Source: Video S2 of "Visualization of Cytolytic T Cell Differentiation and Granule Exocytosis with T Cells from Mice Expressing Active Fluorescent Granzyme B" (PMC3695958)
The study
The authors made knock-in mice in which the protease granzyme B is fused to red tdTomato (GZMB-Tom), and used their cytolytic T lymphocytes (CTL) to follow the steps of an encounter with target cells.

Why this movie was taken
It is the perforin-deficient condition, compared with CTL that have perforin, a pore-forming granule protein. OVA-specific OT1 CTL from Perf-KO-GZMB-Tom-KI/KI mice were added to mouse RMA-S thymoma target cells loaded with OVA peptide. Live confocal microscopy with brightfield. Cyan: calcein, pre-loaded in targets; its loss reports plasma membrane damage. Fluo-4, in CTL: calcium, in rainbow false colour (blue low, red high). Red: GZMB-Tom in CTL granules. Green: TO-PRO-3, a non-permeant nucleic acid dye in the medium. Because red and green may also belong to the Fluo-4 scale, compare panels. Left: all signals; right: same field, apparently without Fluo-4. The printed clock runs from 00:00 to about 12:09, apparently min:s. Scale bar 5 µm.

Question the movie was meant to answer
Without perforin, what happens to calcium and granules in the CTL, and to calcein and TO-PRO-3 signals in the target, during contact?

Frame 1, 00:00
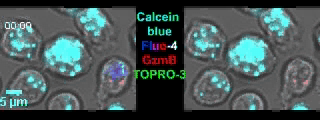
The system is a killer T cell meeting the tumour cells it is primed to recognise. An OT1 CTL reads OVA peptide on MHC class I of RMA-S cells; in CTL generally, receptor triggering raises cytosolic calcium, and granules travel along microtubules to the contact and fuse there. Perforin released with granzyme B then perforates the target membrane, letting granzymes reach the cytosol and start apoptosis. These CTL lack perforin, so the experiment separates the CTL's own response (Fluo-4 for calcium, GZMB-Tom for granules) from damage to the target, read as calcein loss and TO-PRO-3 entry.

At this moment the CTL is apparently searching and not yet activated. It is the one cell with Fluo-4 signal, at the low end of the scale, and a gap of medium still separates it from the large, calcein-rich target nearby. Its elongated body and narrow tail suggest a migrating cell with a uropod. The few GZMB-Tom granules, which persist in the panel without Fluo-4, lie toward that tail, behind the calcium signal and away from its rounded front, as is usual in crawling T cells. The targets hold calcein, unevenly and often in patches, probably partly in compartments, and none shows TO-PRO-3, so their membranes are intact at baseline.

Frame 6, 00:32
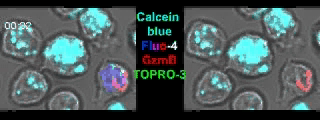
The CTL still appears to be searching: it crawls and changes shape beside the large target without touching it. Fluo-4 signal first spread through most of the cell body, yet it stays at the low end of the scale, so this is not the strong calcium rise expected after receptor triggering. It could reflect a small rise, or more of the dye-filled cytoplasm lying in the confocal slice.

The GZMB-Tom granules then came into view as a bright curved band along the rear flank facing away from the large target. The signal appeared within about 16 seconds, too fast for new granzyme synthesis, so the cell probably turned or shifted and brought an existing granule cluster into the plane. The pink overlap is GZMB-Tom over low Fluo-4, since the band persists without Fluo-4. With no contact and low calcium, this is not evidence of polarised secretion. The targets retain calcein and exclude TO-PRO-3.

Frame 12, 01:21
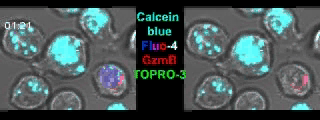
The CTL has paused and rounded up but still shows no sign of antigen triggering. Its trailing tail persisted to about 00:48, then shortened and was gone by 01:21, leaving a nearly circular cell that has barely moved. T cells that recognise antigen also stop and round, but usually with a strong calcium rise. Here Fluo-4 stays at the low end of the scale and a narrow strip of medium still separates the CTL from the large target, so this is more likely a pause or turn between crawling steps, probably through loss of front-rear polarity.

The GZMB-Tom band split into two clusters, then shrank to mostly one on the flank facing away from the large target. The granules are probably shifting within the cell or leaving the focal plane; loss by secretion is unlikely without contact or high calcium.

The large target changes shape too, drawing out a process on its side away from the CTL, while a neighbouring target extends another. Calcein is retained and TO-PRO-3 excluded, so this is probably spontaneous motility of intact cells, not injury.

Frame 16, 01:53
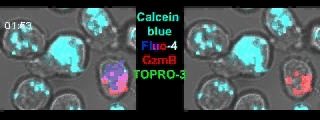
The CTL is ending its pause and apparently repolarising to crawl. The round cell has lengthened into an oval, pushing its granule-poor end toward the protrusion of the neighbouring target, which narrows that gap without clear contact. Fluo-4 stays at the low end of the scale, so this looks like spontaneous motility rather than a response to antigen.

GZMB-Tom first appeared as several scattered clusters by 01:37, then as a large mass at the opposite end and flank, with a smaller cluster across the cell. Recovery in about 30 seconds is too fast for new synthesis and supports the earlier reading that granules had moved out of focus rather than been secreted. Their rearward position fits a microtubule-organising centre lying behind the nucleus, as is usual in crawling T cells, though neither is labelled here.

The large target's process has broadened while its calcein is retained. One tiny TO-PRO-3 speck at the edge of a distant target is not nuclear staining, so there is no sign of target lysis.

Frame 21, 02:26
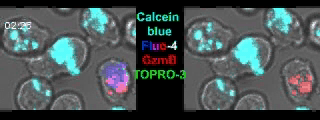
The CTL keeps its new polarity but has neither advanced far nor engaged a target. It stays oval, with its granule-poor end toward the neighbouring target's protrusion. That protrusion has become more sharply outlined, and a strip of medium still separates the two cells. Fluo-4 has spread further into the granule-poor end but remains mostly low on the scale. A few higher pixels at the CTL's edge vanish in the panel without Fluo-4, so they are not TO-PRO-3, and they are too few to indicate antigen triggering.

The GZMB-Tom mass has broken into several clusters, still in the rear half but drawn in from the rear margin. This is probably granule movement along microtubules, or a shift in focus, rather than secretion.

The large target's calcein now occupies a narrower region, leaving a clear zone facing the CTL. Without contact or TO-PRO-3 entry, this probably reflects dye redistribution or cell rotation rather than leakage. Another target bulges toward it, consistent with continuing spontaneous motility.

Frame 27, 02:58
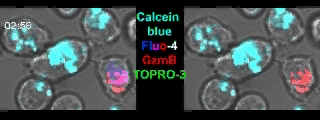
The CTL is now probing its surroundings and may be making its first physical link with the large target, but it is not yet signalling as if triggered. By 02:42 its granule-poor front had flattened into a broad edge over a tapering rear, probably through actin-driven protrusion. By 02:58 a fine process spans the gap from the CTL's shoulder to the large target. It could be a CTL filopodium, although the target may have contributed to it, and no broad synapse-like contact has formed.

Fluo-4 stays low and retreats from the front, while the scattered higher edge pixels disappear, supporting the view that they were not a calcium response. GZMB-Tom gathered at the rear, then formed a larger mass nearer mid-cell with a band left behind. This may be early forward granule movement, but similar shifts occurred without contact, so polarisation is unproven.

The large target keeps its calcein, including a small patch on its CTL-facing side, and excludes TO-PRO-3, again favouring redistribution over leakage.

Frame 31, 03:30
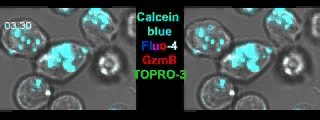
The CTL appears to let its first tentative link go rather than build a synapse, then probably rounds up and lifts out of the focal plane. By 03:14 it has shifted away from the large target, leaving only a short stub at its shoulder where the fine process had been. Fluo-4 has shrunk to small low patches, and GZMB-Tom sits mainly at the rear, which weakens the earlier hint of forward granule movement.

By 03:30 both CTL signals are gone, and a small, highly refractile round cell lies close to the large target. It is probably the same CTL, weakly attached and above the slice, although another cell could have drifted in as the CTL left. Simultaneous loss of a cytosolic dye and a granule protein within 16 seconds fits a change of plane or position better than secretion, so calcium cannot be judged here.

The large target has a calcein-filled tip beside the round cell. It still retains calcein and excludes TO-PRO-3, so there is no sign of membrane damage.

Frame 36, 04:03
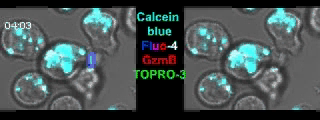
The round cell is probably the CTL, now regaining polarity and making close, perhaps first, contact with the large target. By 03:46 it has shifted along the target's flank with a short tail behind it. By 04:03 it is angular, its side is pressed close to the target, and a protrusion opposite the tail reaches into the gap between the large target and its neighbour, which has itself extended a broad process toward it.

A trace of Fluo-4 at 03:46 becomes a distinct patch in this protrusion, supporting a CTL whose front is re-entering the focal plane. The patch is mostly low, but a central streak sits higher on the scale; it vanishes in the panel without Fluo-4, so it is not calcein. This could be a small local calcium rise or simply more dye in focus, and is not yet clear triggering.

GZMB-Tom is still not visible, so the granules are probably in the out-of-plane body. Both contacted targets retain calcein and exclude TO-PRO-3.

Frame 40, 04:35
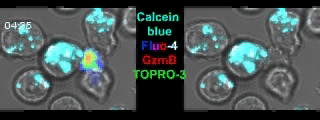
The CTL now appears to have recognised antigen. Within about 16 seconds of its front settling in the gap beside the large target, Fluo-4 jumps from low to well up the scale, then climbs a little further by 04:35. When the whole CTL body was in focus earlier, it stayed low, so more dye in the slice cannot easily explain this. In T cells generally, receptor triggering releases calcium from the ER and opens Orai channels, giving such an abrupt rise; that pathway probably operates here and would not need perforin.

The peak lies against the large target's flank, making it the likelier trigger, although the neighbouring target also borders the CTL. By 04:35 low Fluo-4 extends into the adjoining round body, supporting the view that body and front are one CTL.

GZMB-Tom remains undetected, so granules are probably still out of plane and their recruitment cannot be judged. Both targets retain calcein and exclude TO-PRO-3: signalling has begun without visible membrane damage.

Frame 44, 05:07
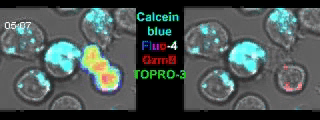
The CTL's calcium response has spread from the contact through the whole cell, so it now looks fully triggered. At 04:51 Fluo-4 is well up the scale across a broader front, while the round body is low with a moderate centre. By 05:07 front, neck and body are all high, with the peak in the body. Some of this is probably the body returning to focus, but the in-focus CTL stayed low before contact, so calcium has very likely risen. Sustained store release and Orai entry would fit, and neither should need perforin.

The body has also lost its pointed tail and rounded up, as T cells often do when calcium stops their migration.

GZMB-Tom reappears at 05:07, confirming that the round cell is the CTL. Most granules lie at its far end, away from the large target, with one small cluster toward the neck, so calcium has risen before clear granule polarisation. The large target keeps its calcein and excludes TO-PRO-3.

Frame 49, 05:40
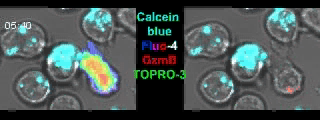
The CTL is sustaining its calcium signal and consolidating its hold on the large target, but its granules have not followed. The front and neck, separate lobes at 05:07, merge by 05:24 into one broad arm against the target's flank. Fluo-4 stays high along the cell's axis, more than a minute after the first jump, while its edges remain low, probably because they are thinner. A plateau this long suggests continued Orai entry, and shows that it does not require perforin.

By 05:40 a low-Fluo-4 process reaches toward the neighbouring target, whose own pointed protrusion has pulled back and rounded, so the large target remains the likelier trigger.

GZMB-Tom shrinks to a small cluster at the CTL's far end, and the one near the neck disappears. Granules have probably moved out of focus; the remaining ones show no recruitment to the contact.

The large target extends a calcein-filled knob to the contact, retains its dye and excludes TO-PRO-3.

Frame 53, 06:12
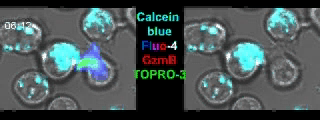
The CTL's calcium signal is subsiding while it keeps hold of the large target. Fluo-4 drops to mid-scale along the whole cell axis by 05:56, then to low in the body by 06:12, leaving a moderate patch only at the contact. Store refilling, Orai inactivation and calcium pumping could produce such a fall, perhaps as one phase of an oscillation. Part of it is probably focal: at 06:12 Fluo-4 fills only part of the outlined body, and GZMB-Tom vanishes too. The high phase therefore lasted only about 90 seconds in this slice, so the sustained plateau inferred earlier is less secure.

The CTL has shortened, drawing its body closer to the target, while its low-Fluo-4 process now reaches almost to the neighbour. GZMB-Tom was last seen at the far end, so its loss is not evidence of secretion at the contact.

The large target's knob merges back into its rounded, calcein-rich edge. The moderate patch at the contact vanishes without Fluo-4, so it is not TO-PRO-3, and the target's membrane appears intact.

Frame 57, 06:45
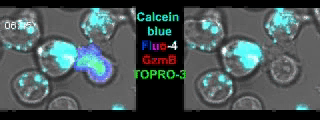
The CTL's calcium signal is recovering, so the fall at 06:12 was a dip rather than the end of the response. By 06:28 mid-scale Fluo-4 runs from the contact through the neck into the round body, and by 06:45 its peak lies in the body, with low signal filling most of the cell's outline. Renewed store release and Orai entry, driven by continuing receptor engagement, could produce such an oscillation without perforin. However, the body is also better filled in the slice, so a focal shift probably contributes.

The CTL keeps its broad arm against the large target, while its process toward the neighbour becomes shorter and blunter, again favouring the large target as the main partner.

GZMB-Tom remains undetected even though the body's Fluo-4 has returned. The granules probably lie above or below the slice, so neither recruitment nor secretion can be judged.

The large target still retains dense calcein up to the contact and excludes TO-PRO-3, about two and a half minutes after the first calcium jump.

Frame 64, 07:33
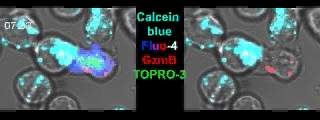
The CTL now shows its first convincing hint of granule recruitment, about three minutes after calcium first jumped. At 07:01 Fluo-4 peaks again from the contact into the body, and small GZMB-Tom clusters reappear both at the neck and at the far end. The neck cluster then enlarges, and by 07:33 it is the main granule mass, lying on the target-facing side of the body but still short of the contact. Dynein-driven movement along microtubules, with the centrosome turning toward the synapse, would explain this and should not need perforin. Focus probably contributes, since granules were out of the slice at 06:45, and some remain at the far end.

Fluo-4 eases by 07:33 to a moderate central streak, consistent with fluctuating calcium. The neck has thickened, merging body and arm into one broad cell. A fine calcein-bearing tip from the neighbour also reached the CTL's process, so a second contact is possible.

The large target retains calcein and excludes TO-PRO-3.

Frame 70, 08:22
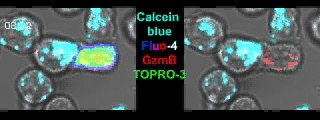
The CTL fires another calcium rise, the strongest since its first response though not as high. Fluo-4 was still low with a moderate centre at 07:49, then by 08:06 it climbed well up the scale through much of the cell, and the peak lay mid-cell at 08:22. Only a small part reaches the upper scale, whereas at 05:07 to 05:40 a third or more of the cell did. The body already filled much of the slice before the jump, so focus alone is unlikely to explain it. Renewed store release and Orai entry at a persisting contact would fit, again without perforin.

The granules came closer to the synapse but did not all stay there. GZMB-Tom first extended along the target-facing side, almost to the contact, strengthening the recruitment reading. By 08:22 this band had broken into smaller clusters, with at least as much signal at the far end. Granules probably moved or left focus; secretion cannot be established.

The CTL has withdrawn its process from the neighbour and become a compact block against the large target. That target keeps its calcein, and the high CTL signal vanishes without Fluo-4, so it is not TO-PRO-3: strong signalling still brings no visible membrane damage.

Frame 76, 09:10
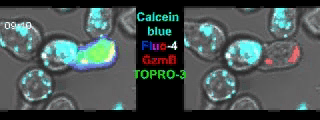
The CTL is holding its calcium high instead of letting it fall again. Fluo-4 has stayed well up the scale through most of the cell for about a minute since 08:06, with only the mid-cell peak easing by 09:10. The cell stays well filled in the slice, so continued receptor signalling and Orai entry at the persisting contact probably maintain the rise. The palest edge areas coincide with GZMB-Tom, so they are overlap rather than extra calcium.

The granules have sorted into two groups. Scattered GZMB-Tom clusters consolidated by 09:10 into a compact band at the far end and one small cluster near the large target, which weakens the earlier recruitment reading. High calcium has therefore not produced lasting polarisation in this slice, although granules out of focus could be missed.

The CTL also bulges toward the neighbour, whose calcein-bearing tip now meets its edge, so it may be engaging two targets. The large target is rounder but keeps dense calcein at the contact and excludes TO-PRO-3.

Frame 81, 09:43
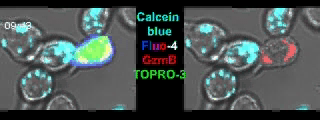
The CTL is sustaining its longest calcium elevation so far, over 90 seconds, at a level below its first peak at 05:07 to 05:40. By 09:43 Fluo-4 is well up the scale almost evenly from the large target to the far end, removing the weaker zone near the contact seen at 09:10. The cell has also become shorter and rounder, consistent with a calcium-arrested T cell, though its fuller shape may put more dye in the slice.

The granules remain split. The GZMB-Tom cluster near the large target loosened, then regrouped larger, while the far-end band spread along the margin toward the neighbour. Modest movement toward both partners is possible, but most granules still lie away from the large target, so calcium and granule position remain uncoupled here.

The large target tapers away from the CTL toward another target, and a fine process of uncertain origin juts from beside the synapse. Its calcein stays dense at the contact but covers about a sixth less area than at 09:10. The cell's changed shape and more refractile outline suggest that part of it has left the slice. TO-PRO-3 stays out, so there is no sign of a large breach, although slow dye loss cannot be excluded.

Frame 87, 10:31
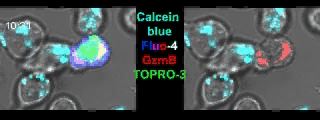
The CTL's calcium is fluctuating again while its granules make their clearest approach yet to the synapse. Fluo-4 stayed high at 09:59, sagged to mid-scale through the body by 10:15, then partly recovered by 10:31, consistent with oscillating store release and Orai entry.

The GZMB-Tom cluster near the large target moved up against the contact. By 10:15 granules formed a broken chain along the flank, linking it with the far-end group around a granule-free area that is probably the nucleus. This suggests microtubule transport around the nucleus, and strengthens the recruitment reading without perforin. It is still partial: by 10:31 the chain had mostly gone and the far-end mass was larger again.

The fine process beside the synapse became a blunt lobe carrying low Fluo-4, so it probably belongs to the CTL.

The large target's calcein is now concentrated beside the contact, and its area in the slice has fallen by more than a third since 09:43. Two targets away from the CTL show no such fall, so bleaching alone does not explain it. The cell is elongated and refractile, and TO-PRO-3 stays out, so it has probably moved partly out of the slice. Slow dye loss is also possible, but nothing here reports a breach of the membrane.

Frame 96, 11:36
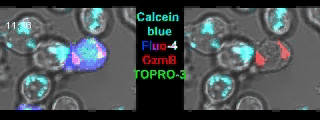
The CTL now holds its most compact granule group at the synapse, and keeps it there while its calcium falls. By 10:48, GZMB-Tom clusters again formed a broken chain along the flank. By 11:04 they had condensed into one mass beside the large target. At 11:36 it is still there and makes up about half of the granule signal in the slice, the far-end group having shrunk to match it. This maintained cluster strengthens the recruitment reading without perforin, probably through microtubule transport, although polarisation is incomplete and secretion is not shown.

Fluo-4 held mid-scale until 11:20, then dropped to a low level with a moderate centre by 11:36. The cell still fills the slice and its granules remain in view, so calcium has probably fallen, through pumping and reduced entry, more than focus has changed. A low-Fluo-4 foot spreads along the target, so adhesion outlasts the peak.

The large target draws in its tail and rounds up. Its calcein stays dense at the contact, with only a small further loss of area, and TO-PRO-3 is excluded about seven minutes after calcium first jumped. Another Fluo-4-bearing cell, probably a second CTL, enters near another target.

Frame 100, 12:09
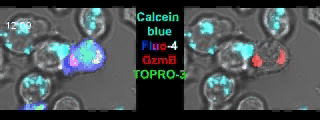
The CTL is still signalling as the recording ends: the calcium fall at 11:36 now looks like another trough in an oscillation. Fluo-4 sank slightly further by 11:52, then recovered to about mid-scale in the cell's centre by 12:09 while the margins stayed low. Renewed store release and Orai entry at the persisting contact would fit.

The CTL keeps its compact GZMB-Tom cluster against the large target, now for over a minute, so lasting though partial recruitment occurs without perforin. The far-end group shrank by 11:52 and partly recovered, probably by granule movement or refocusing, and secretion remains unproven. The low-Fluo-4 foot still grips the target.

The large target keeps dense calcein at the contact and excludes TO-PRO-3 nearly eight minutes after the first calcium jump, although its calcein now covers about 70% less area than at that jump. Calcium signalling and granule approach have therefore produced no visible TO-PRO-3 entry. This alone does not show that perforin was needed: in the study's perforin-sufficient movie, TO-PRO-3 first appeared at the synapse about eight and a half minutes after calcium rose, later than this recording reaches. The probable second CTL also reaches mid-scale Fluo-4 near another target, perhaps starting its own response.

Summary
A CTL reads OVA peptide on a target through its T-cell receptor. In T cells generally this opens calcium entry and draws granules to the synapse, where perforin would let granzymes into the target. This CTL lacks perforin. From 00:00 to about 02:58 it crawled and probed with low Fluo-4, its GZMB-Tom granules mostly rearward. After an apparent change of plane at 03:30, the probable same cell settled against the large target by 04:03, and calcium jumped by 04:19. The signal spread cell-wide and was highest at 05:07 to 05:40, dipped at 06:12, rose to a lower but longer high phase from about 08:06 to 09:59, then fluctuated to the end. Granules lagged: a first hint of recruitment came at 07:33, retreated, and became a compact cluster beside the target from 11:04 to 12:09, holding about half of the granule signal in the slice while a second group stayed at the far end. The target excluded TO-PRO-3 throughout and kept dense calcein at the contact, but its calcein area shrank steadily.

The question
Partly answered. Without perforin, the CTL still raises calcium strongly and repeatedly on contact (04:19–05:40, 08:06–09:59). The first high phase, about 90 seconds, is close to the 100-second median reported for strong OVA stimulation of perforin-competent OT-I CTL (PMC8302442). Some granules reach the synapse (07:33–08:06, then from 10:15), roughly in line with the six minutes reported for OT-I CTL (PMC4448150), though recruitment is incomplete and secretion is not shown.

The contacted target shows no TO-PRO-3 entry and no abrupt calcein loss in the 7 min 50 s after the first calcium jump. Its calcein area does fall by about 70%, while two uninvolved targets lose little or gain. It also becomes smaller and more refractile, so a shift out of the slice probably contributes, but slow dye loss is not excluded. Calcein loss is in any case not a clean sign of a hit: in the perforin-sufficient movie (Video S1) the attacked target and another target faded alike before any TO-PRO-3 appeared.

In Video S1 a TO-PRO-3 patch first appeared at the synapse about eight and a half minutes after calcium rose, and became persistent later still. The present recording stops before that, so the target's survival here cannot be credited to missing perforin. One CTL, one focal plane and a short recording are the limits; a longer record of several pairs is needed.

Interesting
1. The granules split into two groups on opposite sides of the CTL (08:22, 09:10, 12:09), whereas in Video S1 they merged into one column reaching the synapse within about seven minutes of the calcium rise. One pool may be untethered from the centrosome, or drawn toward the neighbouring target. The split is clear in this slice; its cause is uncertain, and two cells do not show a perforin effect. Volumetric imaging with a labelled centrosome, comparing isolated pairs with CTL touching two targets, would test this.

2. Calcium fluctuates here, and granule position does not follow it: most granules lay away from the target during the long high phase, and the synaptic cluster, once formed, stayed through a calcium fall (11:20–11:52). In fixed OT-I conjugates, granule recruitment needs stronger receptor signalling than centrosome polarisation does (PMC2791175), so calcium may permit recruitment while summed signal strength decides it. Confidence is low to moderate, since focus contributes. Video S1 stays at the top of its calcium scale, but the display scales may differ. Ratiometric calcium imaging in 3D, with graded peptides, would test this.

3. The large target's calcein concentrates beside the synapse (05:40, 10:31, 12:09), and the attacked target in Video S1 also holds a dense calcein band there, before TO-PRO-3 appears. Perhaps its organelles or cytoplasm reorient toward the CTL, independently of perforin. Confidence is low, because calcein was already patchy. Organelle markers in targets with and without OVA peptide would test this.

